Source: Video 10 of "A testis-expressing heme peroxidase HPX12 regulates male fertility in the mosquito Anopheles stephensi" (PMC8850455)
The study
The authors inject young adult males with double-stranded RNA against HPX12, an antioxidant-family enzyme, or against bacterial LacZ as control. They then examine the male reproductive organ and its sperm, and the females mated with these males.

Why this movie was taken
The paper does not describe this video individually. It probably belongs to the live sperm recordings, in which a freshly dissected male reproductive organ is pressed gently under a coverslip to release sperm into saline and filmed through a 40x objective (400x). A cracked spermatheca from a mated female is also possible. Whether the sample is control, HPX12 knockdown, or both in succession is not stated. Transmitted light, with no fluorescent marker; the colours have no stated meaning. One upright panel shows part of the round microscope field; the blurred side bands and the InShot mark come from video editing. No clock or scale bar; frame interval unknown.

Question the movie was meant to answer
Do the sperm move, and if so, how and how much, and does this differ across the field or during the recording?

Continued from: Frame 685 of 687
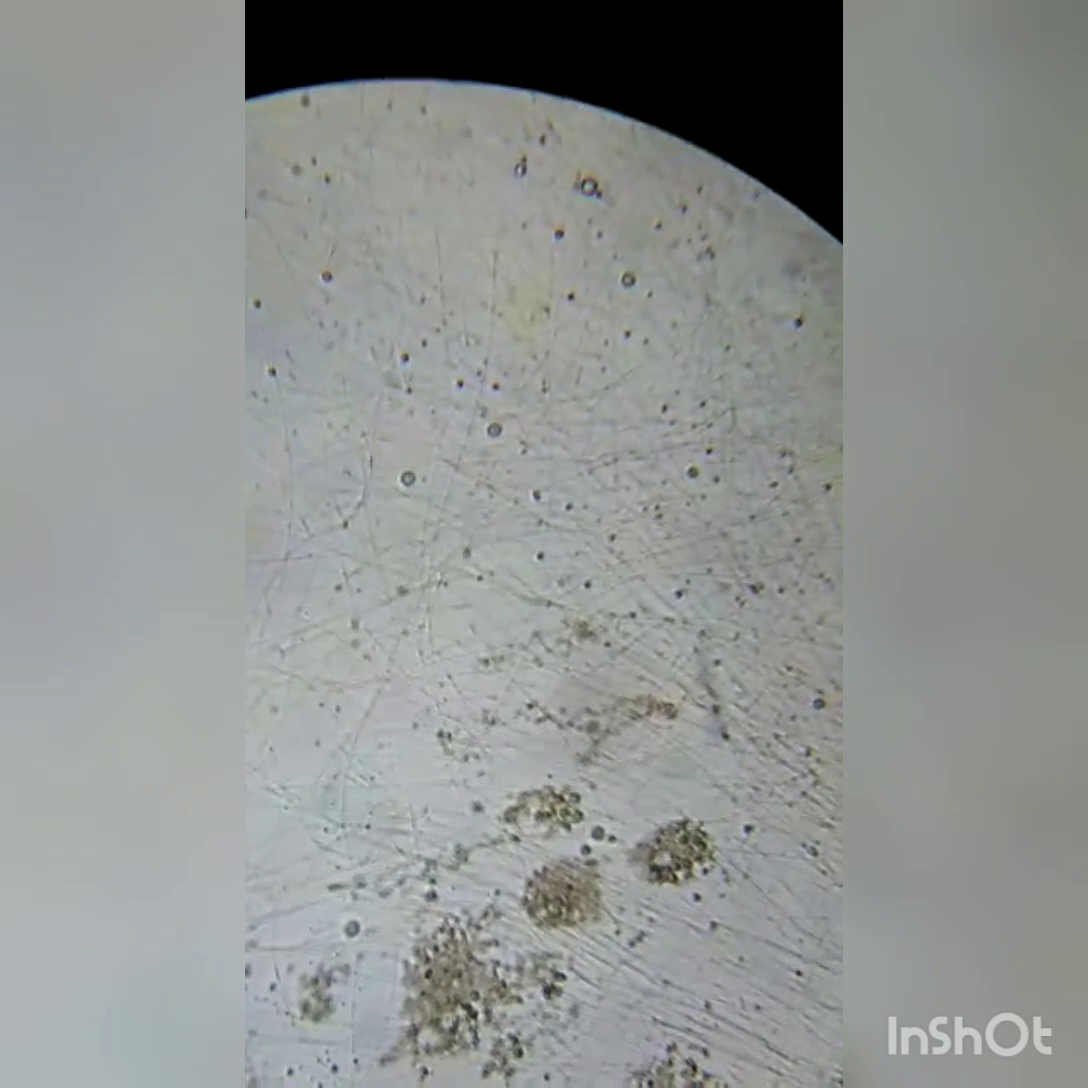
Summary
Mosquito sperm are thread-like cells whose dynein-driven axonemes bend the flagellum using ATP. They develop in cyst bundles and are stored in the male tract; seminal secretions can influence their activity. Here spilled tissue, probably a pressed male tract, holds abundant sperm that show no resolvable beating. No clock is shown, so times are frame numbers.

Early on (3–11), tails lie in dense, curved tracts around round bodies. Stage movement then brings more of the preparation into view (79–251), followed by loosened tails arching past a shed cuticular scale (271–305). Around 273–295 a shadow covers and uncovers the margin without sperm dispersing. A broad tail mat appears by 391, where crosswise and lengthwise tails overlap in layers; the crosswise set then fades from view by 477 without the sperm turning. By 555–685, sparser, crossing tails surround granule-filled cell clusters. In sharp pauses, tails keep their bends and most droplets hold their spacing. The stage and camera account for nearly all displacement. The exceptions are one granule creeping past a pale round body (305–349) and a few small droplets drifting slowly toward the clusters late on (about 585–685), most likely in weak flow.

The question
The movie answers this partly. I saw no sperm swim and no bend travel along a tail, either in packed tracts (271, 301–305) or among loose, crossing tails (555–685). The strongest evidence is the repeated shapes during the pauses before 391 and 643 and in the near-stationary stretch to 685, where bending wider than about a tail's width should have shown. Vigorous, unsynchronised motility is therefore unlikely there. Small or fast beats, especially in blurred or shadowed areas, remain possible. I found no motility difference across the field or over time, although different regions were sampled at different moments. Treatment is unstated and no control is identifiable, so the movie cannot show whether HPX12 affects motility. A companion recording in the same format (Supplementary Video 9) also holds still tails, but its treatment is not identifiable from the recording either.

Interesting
First, many tails stay nearly parallel after release (3, 291, 391). They may retain cyst-bundle order or be held by secretion, or pressing may have combed them; confidence is moderate for the order, low for its cause. Nuclear staining would test whether heads remain in register, and gentler release would test for shear.

Second, granule-filled clusters fray into spheres resembling those among the tails (555–685). They may be fat body shedding lipid or gland cells shedding secretion; I am fairly confident of the association, not of cell identity. Neutral-lipid dye, accessory-gland protein antibodies and separately dissected tissues would distinguish these.

Third, loose tails remain still with clear saline between them, even as a few free droplets drift past (585–685), so packing alone is a poor explanation and the tails are probably anchored. Anchored live tails could still bend, so they may also be unactivated, chilled or dead; confidence is moderate for quiescence and low for cause. Viability staining, non-stick slides, controlled warming and added accessory-gland extract or protease, which activates sperm in Culex, could separate these, using high-speed imaging of blinded control and knockdown samples.

